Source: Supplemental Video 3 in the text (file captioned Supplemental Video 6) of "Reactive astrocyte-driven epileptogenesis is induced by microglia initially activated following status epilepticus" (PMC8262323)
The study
The authors induce status epilepticus in mice with pilocarpine and examine microglia, astrocytes and later seizure susceptibility, including calcium imaging in acute hippocampal slices.

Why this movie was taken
It is part of a set of drug tests on astrocyte calcium signals. Slices come from Glast-CreERT2 flx-GCaMP3 mice about 4 weeks after status epilepticus. Astrocytes in CA1 stratum radiatum express the calcium sensor GCaMP3 (grey, brighter when calcium rises), imaged by two-photon microscopy. Left: before cyclopiazonic acid (CPA, 20 µM), used to deplete intracellular calcium stores; right: after CPA. The methods give 10 min of drug application and 10 min of recording; no clock is printed and the frame interval is not stated. Scale bar 20 µm.

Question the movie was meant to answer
Does depleting intracellular calcium stores change astrocyte calcium signals in these slices, and if so how?

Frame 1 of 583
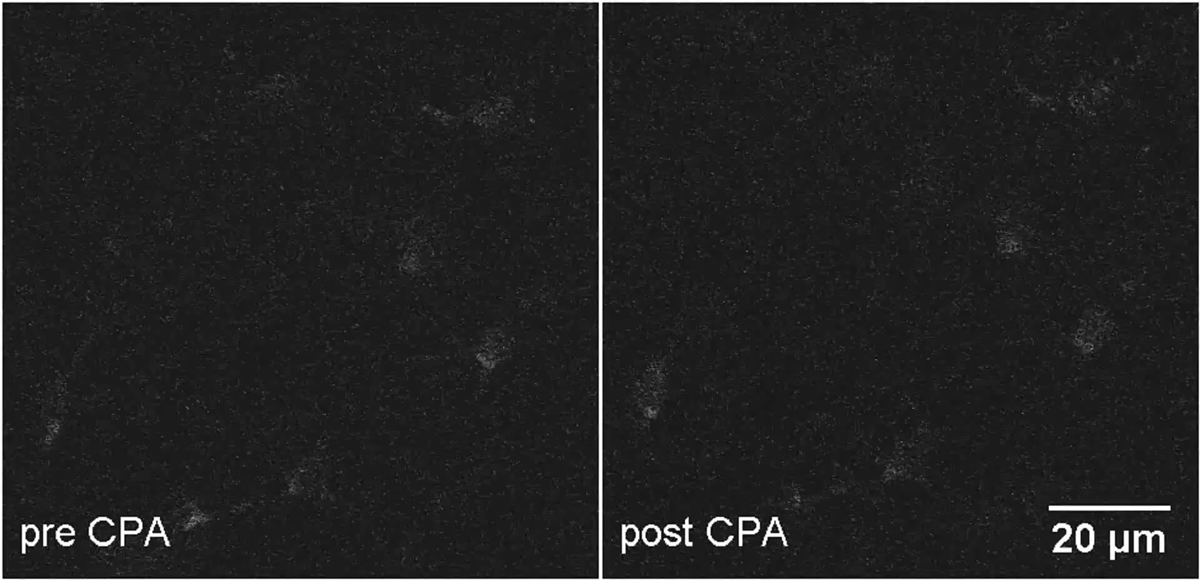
These are astrocytes of CA1 stratum radiatum, about four weeks after status epilepticus, and at this instant most are near resting calcium. GCaMP3 is dim when little calcium is bound, so only a handful of cell bodies and a few thick proximal branches stand out faintly. The fine processes that fill the space between them, and wrap synapses and vessels, are almost dark.

In astrocytes generally, transmitters acting on Gq-coupled receptors produce IP3, which opens IP3 receptors, chiefly type 2, on the endoplasmic reticulum. The released calcium can spread as a wave, and the SERCA pump then returns it to the store. Calcium also enters across the plasma membrane, especially in fine processes. CPA blocks SERCA, so the store leaks empty and cannot refill. Signals that need the store should fade, while those fed by entry should persist; emptying can also open store-operated channels and raise resting calcium.

The same six somata appear in both recordings, so each cell can serve as its own control. Their resting signal is similarly low after CPA, with no obvious shared rise, though the left-edge soma is a little brighter. Before the drug, a small spot at the end of the lower-edge astrocyte's branch is brighter than the same spot after it, perhaps from higher local calcium or a small focal shift. A single frame cannot yet show whether activity differs.

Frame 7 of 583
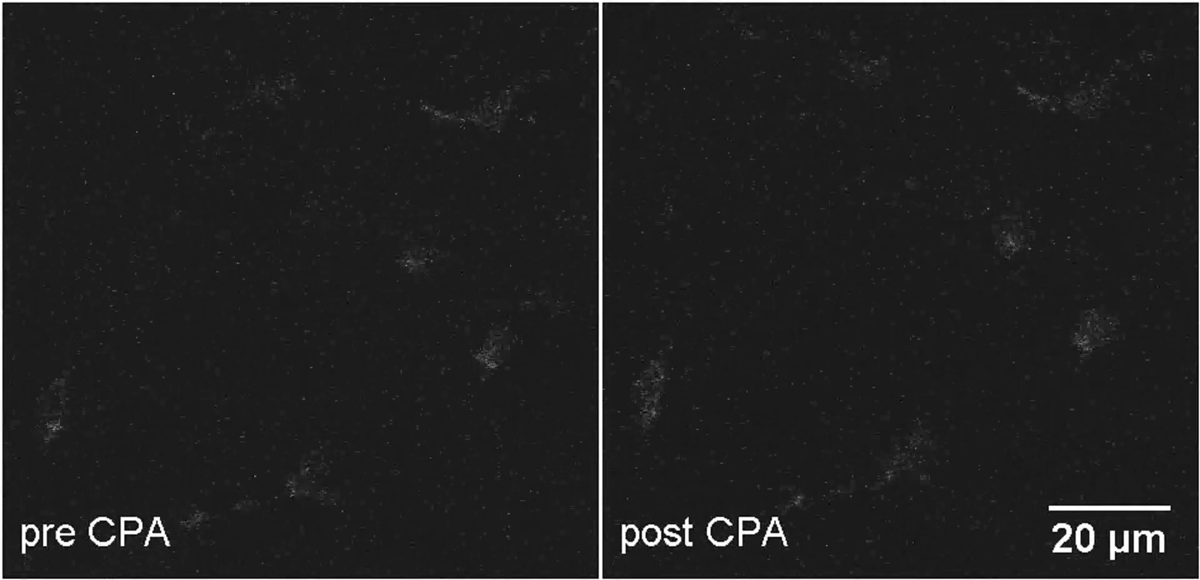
Before CPA, a calcium signal confined to the end of one astrocyte branch is fading, while all the somata stay near rest. The small spot at the end of the lower-edge cell's branch is clearly bright for the first four frames and close to its resting level by frame 7. The soma at the other end of that branch dims no more than its neighbours. A local fall in calcium therefore explains the spot's early brightness better than the focal shift I suggested, though a very local movement is still possible.

Such a decay normally reflects SERCA returning calcium to the endoplasmic reticulum, together with plasma-membrane pumps and sodium-calcium exchange. The onset was not recorded, so these frames cannot tell whether store release or entry started it. If the 583 frames span the 10-minute recording, the decline took several seconds. A branch can therefore hold a signal that its soma does not share.

After CPA, no cell clearly rises or falls beyond the flicker, but this stretch is too short to count as suppression.

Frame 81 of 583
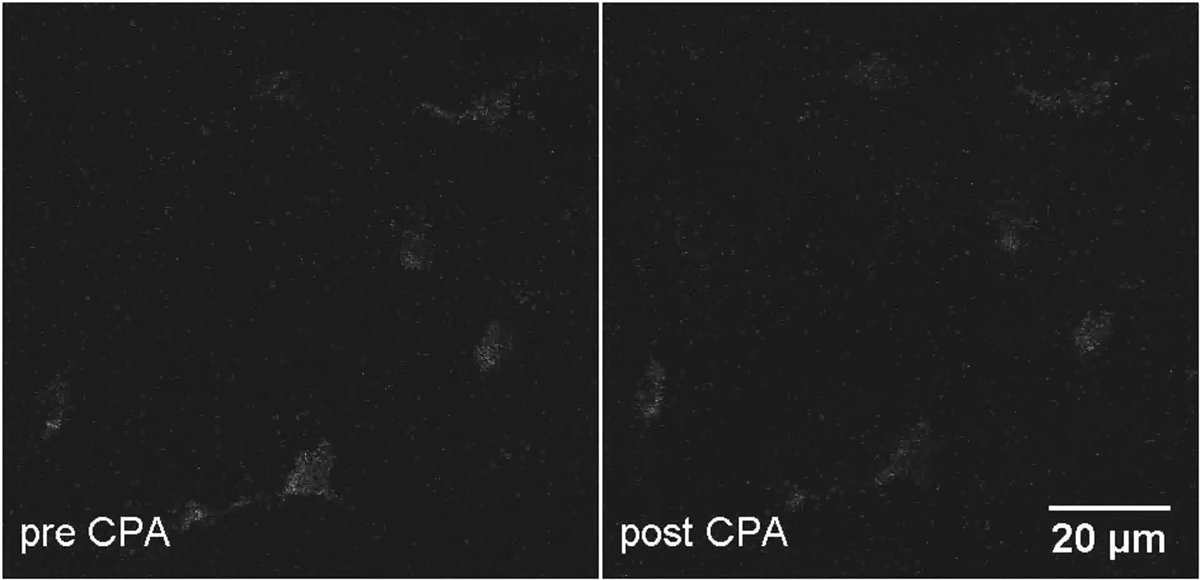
Before CPA, four of the six astrocytes produce separate, brief somatic calcium transients. The uppermost soma fires first, around frames 27–35. The branch-end spot of the lower-edge cell then brightens alone around 55. The right-hand soma gives a strong rise that peaks at 61 and clears by about 72. The left-edge cell lights its process from about frame 60, its soma follows at 64–66, and both are near rest by 73. The lower-edge soma rises from 74, peaks at 77 with a short process beside it, and is still raised at 81, while its branch-end spot brightens only at 79–80.

The left-edge cell thus seems to pass calcium from process to soma, and the lower-edge cell from soma outward, although separate local rises are possible. Rises that fill a whole soma suggest IP3-driven store release, but the frames do not show the source. The last three cells fire within about 20 frames, which could reflect shared input, gap-junction or ATP signalling, or chance. Two somata stay at rest, so this is not a field-wide wave.

After CPA, none of these somata shows a comparable rise; only a faint patch comes and goes away from them, around frames 38–54.

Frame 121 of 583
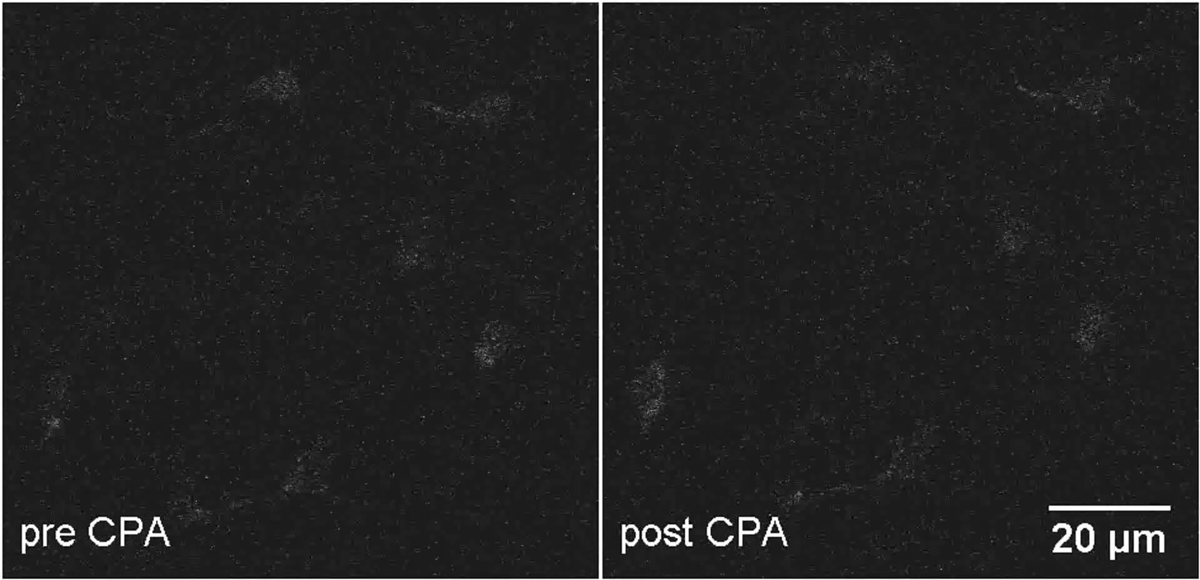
Before CPA, the lower-edge astrocyte fires twice in quick succession. Its soma, already declining at frame 81, falls most of the way to rest by 86, then rises again from 87, peaks at 90–91 and is back near rest by about 100. The two peaks are only about 13 frames apart (some 13 s if the frames span 10 minutes). The store was therefore either not emptied by the first release or quickly refilled by SERCA. During the second peak a short process on the side of the soma opposite the branch brightens again, but the branch-end spot, which lit up after the first peak, stays at rest. Calcium released in the soma thus reaches some processes and not others, perhaps because IP3 or receptor density differs between them.

The neighbouring somata do not follow, which argues against a wave passing between cells. From about frame 119 the uppermost soma brightens before CPA and remains raised at 121, probably the start of another transient, although the image is grainier in this last frame.

After CPA, no soma shows a comparable rise and decay, and resting signal remains low.

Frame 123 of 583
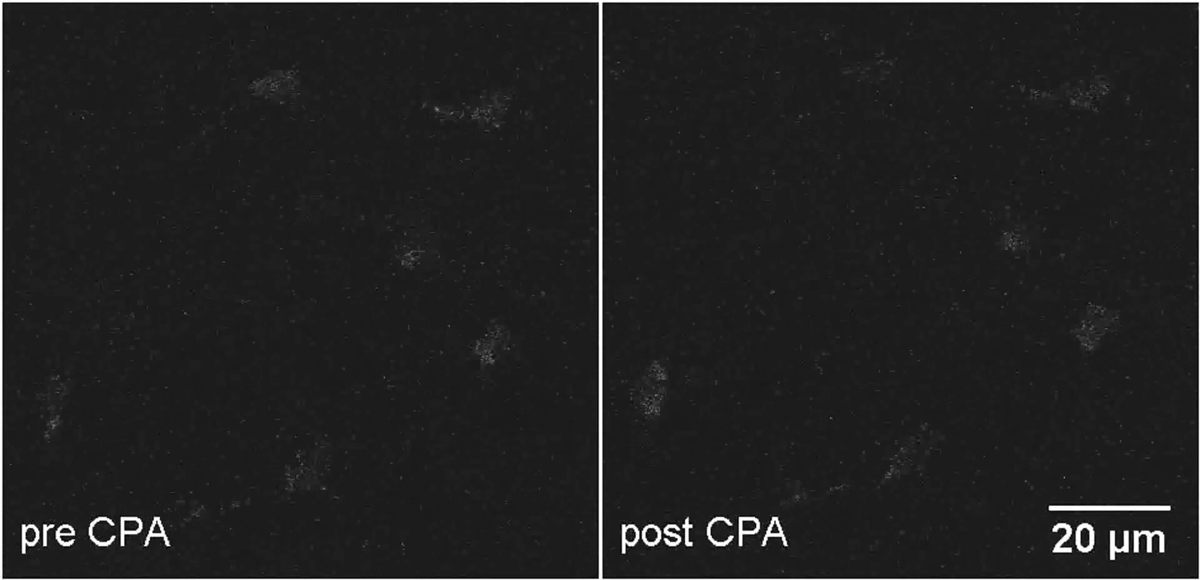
The uppermost astrocyte is in the middle of a calcium transient before CPA. Its soma was already brightening before the extra grain of frame 121 and stays brighter than its own resting level through 122 and 123, when the image has cleared. The rise is therefore real, and it is this cell's second in the recording. Its slow plateau over several frames, without a clear signal in the process beside it, fits release within the soma, although entry is not excluded.

The other astrocytes stay near rest, including the lower-edge cell that fired twice earlier. Before CPA, rest therefore separates the transients of each cell, with leak from the store and calcium entry presumably balanced by SERCA and plasma-membrane extrusion.

After CPA, the left-edge soma is steadily a little brighter than the same cell before the drug. This could mean slightly raised resting calcium, as store-operated entry might produce, but a small focal shift would look the same, and the other somata show no consistent increase. Three frames are too few to say whether CPA suppresses transients, although the uppermost soma is quiet after the drug.

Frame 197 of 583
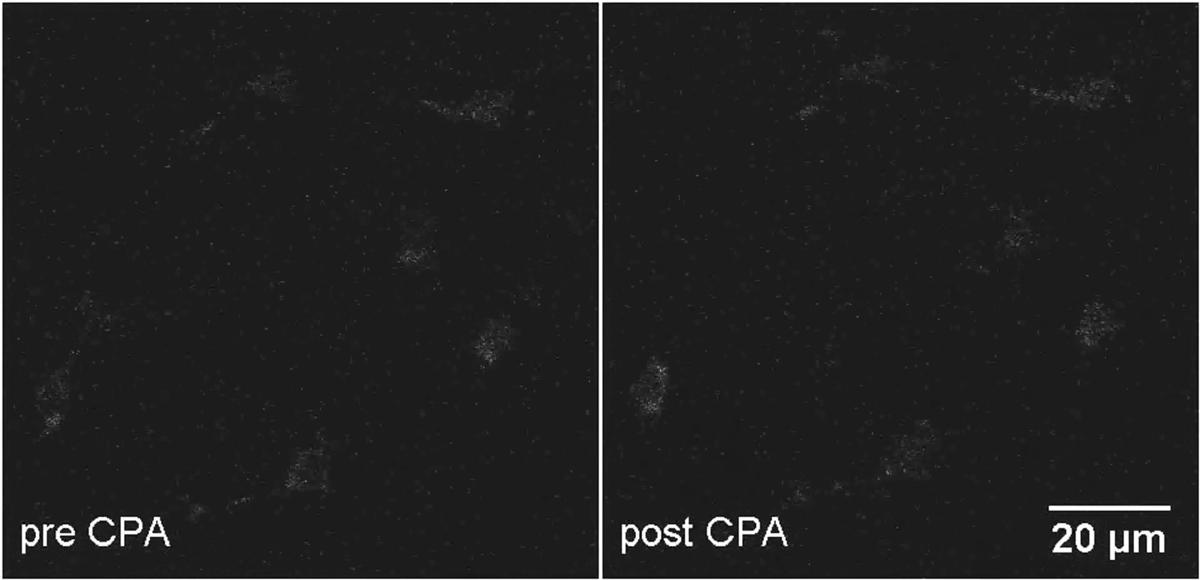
Before CPA, the astrocytes are active in processes as well as somata. The uppermost soma ends its transient by about frame 129. The left-edge cell then raises calcium along its process around 131–139, but its soma stays near rest, and the lower-edge cell's branch-end spot brightens alone around 143. In awake mice, too, some astrocyte events begin in distal processes and fade before activating the soma [PMC11089000]. A short process beside the uppermost soma flashes at 156 and again at 168, while that soma rises over 164–178.

The lower-edge soma fires a third time from about 169, with repeated peaks near 171, 185 and 191, and is near rest by 197. Such repeats fit cycles of IP3-driven release and SERCA refilling, though repeated input could also set the timing. A dim patch about 40 µm away is active from 167 to 191, and another patch and a thin process appear by 185–187. The patches probably belong to fine processes of other astrocytes. Coupling or shared transmitter input could explain the overlap, but so could chance.

After CPA, no soma shows a comparable rise. Faint local signals still appear, including a thin process beside the left-edge soma around 128 and a spot beside the uppermost soma at 197, possibly calcium entry or residual store release.

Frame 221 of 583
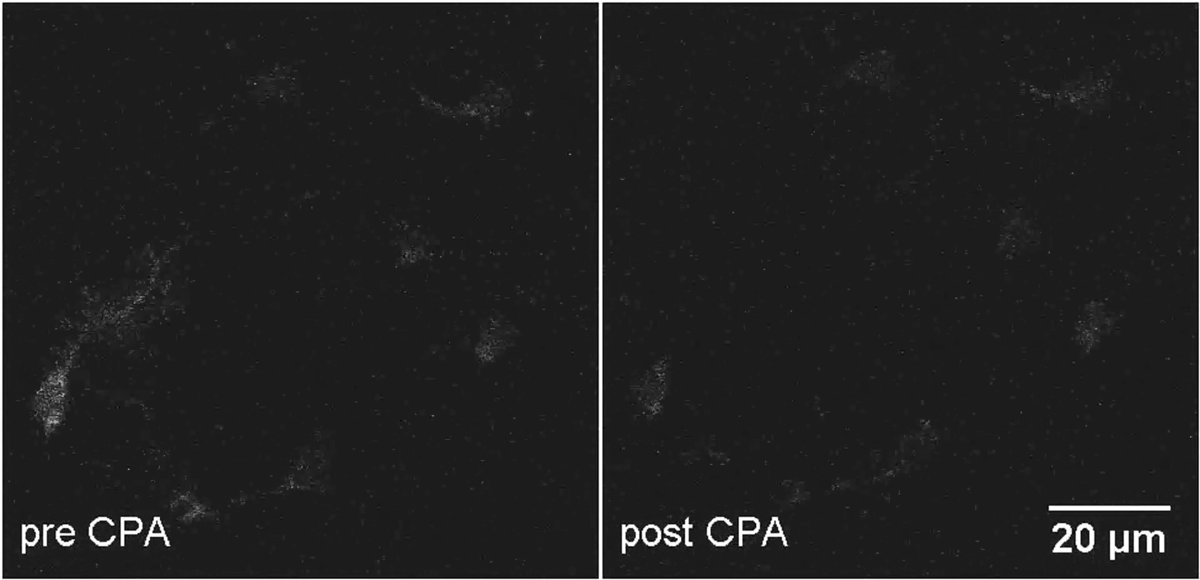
Before CPA, the left-edge astrocyte fires its largest calcium transient so far, and the signal travels from its process into its soma. Everything is near rest at frame 217. The outer part of the branched process, some 20–30 µm from the soma, is bright at 218, the stretch leading to the soma at 219, and the soma itself fills at 221. Covering about 20 µm in three frames (about 3 s if the frames span 10 minutes) suggests regenerative IP3-driven store release, with calcium sensitizing the next receptors. A delayed response of the soma to the same input is also possible. In awake mice, hippocampal astrocyte signals often run from fine processes toward the soma in this way [PMC11089000].

A separate local rise began earlier. The small spot at the end of the lower-edge astrocyte's branch brightens at 200–206, dims, and rises again from 208 in a ring about 5 µm across, while that soma remains near rest. The ring could be an endfoot around a capillary, but no vessel marker confirms this.

After CPA, no comparable process-and-soma event appears, again fitting a need for filled stores. The spot beside the uppermost soma fades within several frames, so weak local signals remain. The left-edge soma only flickers.

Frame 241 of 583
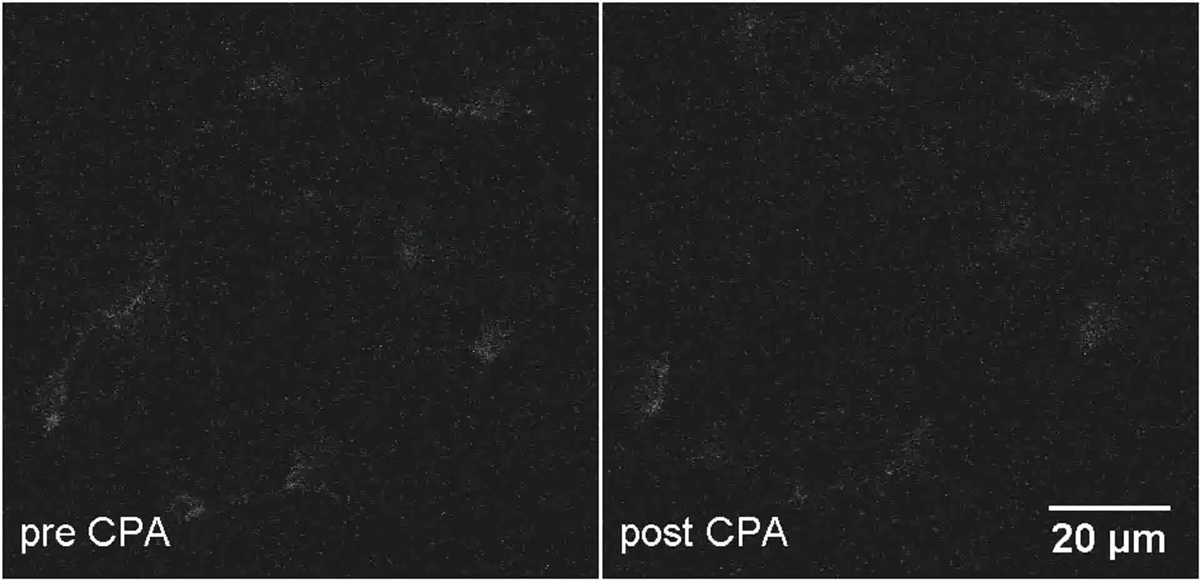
Before CPA, the left-edge astrocyte clears its large transient, with different timing in its two compartments. The soma stays high through about frame 229, drops to half by 232 and is near rest by 236–238. The process peaked first, is already dimming by 224, and still holds a faint signal at 241. The first compartment to rise is thus the last to fall, so its lingering signal suggests continued local release or entry, or slower extrusion there. If the frames span 10 minutes, the somatic transient lasts about 16 s, typical of store release followed by SERCA reuptake. Neighbouring somata do not follow.

The ring at the end of the lower-edge cell's branch keeps pulsing, with a rise around 228–237, a dip at 238 and renewed brightness by 241. It outlasts the somatic transients here while its own soma stays at rest, as repeated local release or entry would produce.

After CPA, a dim patch appears at the top edge from about 231 and another between the left-edge soma and the lower-edge branch end from about 220; both remain at 241. They probably belong to fine processes. Calcium entry or residual release could drive them; no soma fires fully.

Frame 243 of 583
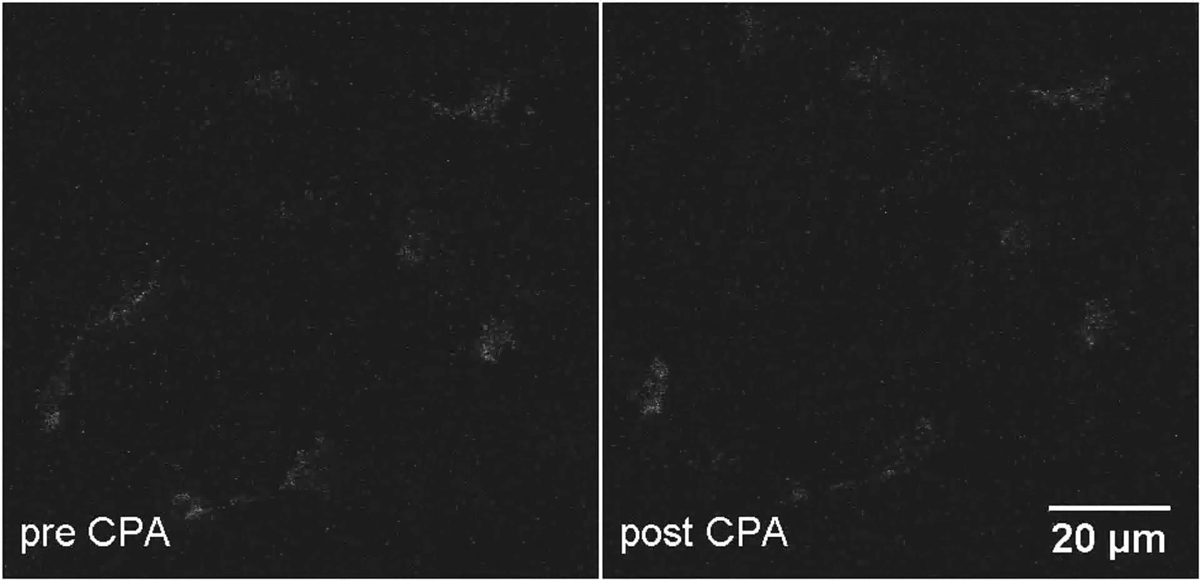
Before CPA, the left-edge astrocyte is still in the slow tail of its large transient: its soma stays near rest, while the branched process holds a weak signal through frame 243. The signal persists once the extra grain of frame 241 is gone, and it is well above what the process shows at rest, so it is real calcium and not just resting GCaMP3. A faint link between process and soma at 243 supports both belonging to one cell. The process probably still has some local release or entry, or clears calcium more slowly than the soma. No somatic transient begins.

The ring at the end of the lower-edge cell's branch is clearly bright over these frames, in another of its pulses, while the soma it leads to stays near rest. The two processes are thus active at once in different cells, each without its soma. Shared input could explain this, but so could chance.

After CPA, the top-edge patch remains faint, and the somata show no change beyond flicker. Three frames add nothing to the comparison between conditions.

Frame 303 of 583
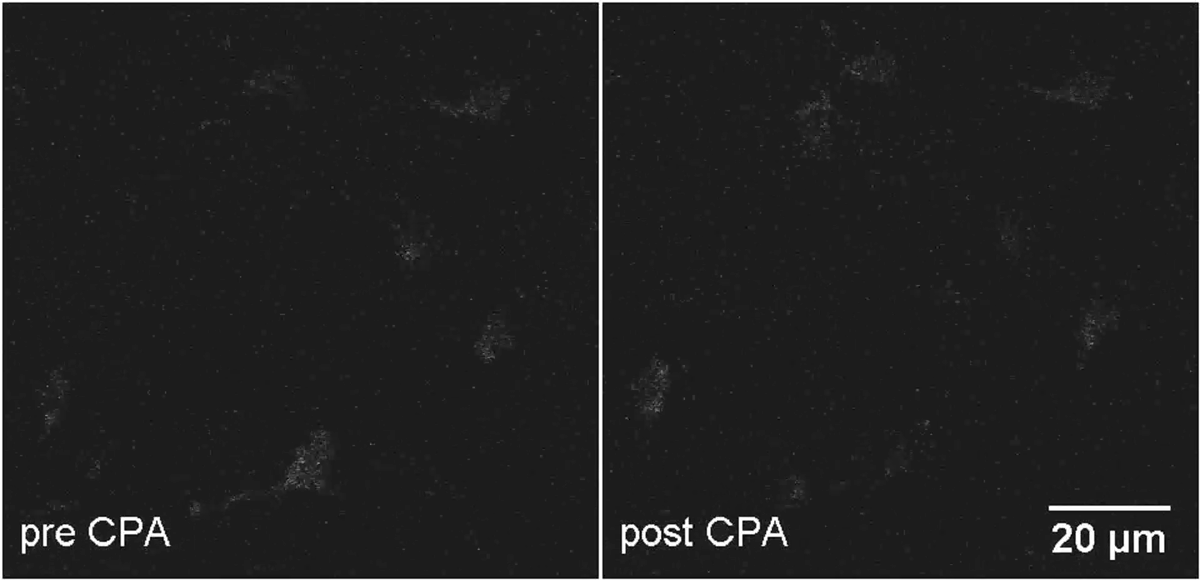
Before CPA, the left-edge astrocyte's process finally switches off, and two other astrocytes fire. The process declines until about frame 255, holds a weak, fairly steady signal to 287, then goes dark by about 293. It thus outlasts its soma by about 50 s (if the frames span 10 minutes), and the quick end fits a local calcium source that shuts off better than slow extrusion alone. Store release or membrane entry could supply it. The uppermost soma gives a transient around 261–273.

The lower-edge cell's branch-end spot pulses again at 280 together with the branch; its soma rises only slightly at 281–285, falls by 293, and fills brightly at 300–303 while its neighbours stay near rest. The first rise seems to have faded on its way in, whereas the second fills the soma without a preceding spot signal. The uneven gaps between its transients suggest varying input or IP3 rather than a fixed refilling clock.

After CPA, the top-edge patch fades by about 293, the lower-edge cell's branch-end spot brightens around 289–303, and a larger patch, roughly 6 by 12 µm, lights up beside the uppermost soma by 301. Activity after CPA is therefore not just tiny spots; entry or incomplete store depletion could sustain it. No soma fires.

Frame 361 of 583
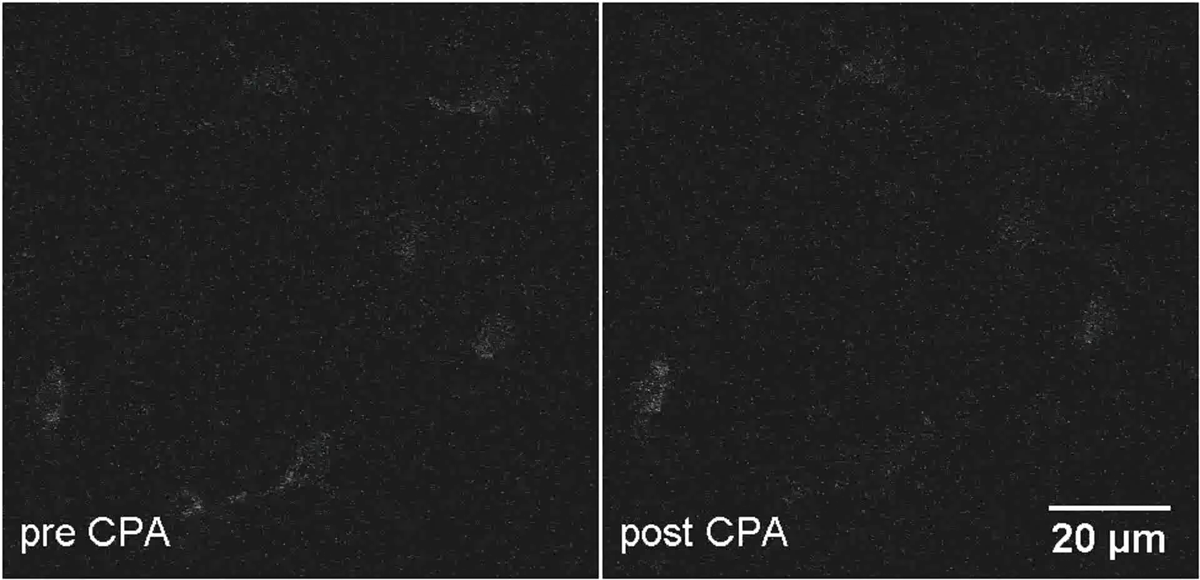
Before CPA, the left-edge astrocyte fires again near the end of this stretch, process first. Its branched process lights at frame 352, the soma follows at 354–356, and both are near rest by about 360. This is the same inward order as its large transient, but the process clears promptly this time. The lower-edge cell's branch-end spot then brightens abruptly at 357–358, its strongest signal yet, and the branch joins by 360.

Earlier, the lower-edge cell ended its transient soma first: by frame 310 the soma had fallen sharply while the branch still glowed and the spot brightened late, at 309–315. From about 324 to 356 two dim patches come up one after the other near the upper left edge, and a third flickers between the somata at 339. They are probably fine processes of other astrocytes.

After CPA, the large patch beside the uppermost soma fades by 313, so it was a transient. The left-edge soma brightens modestly from about 310, stays raised through about 342, with a short process faintly visible, and declines by 351–361. Somata are thus not fully silent after CPA. Its slow, shallow shape could reflect store-operated entry or residual release with clearance lacking SERCA. A focal drift alone fits less well, since no other soma brightens with it.

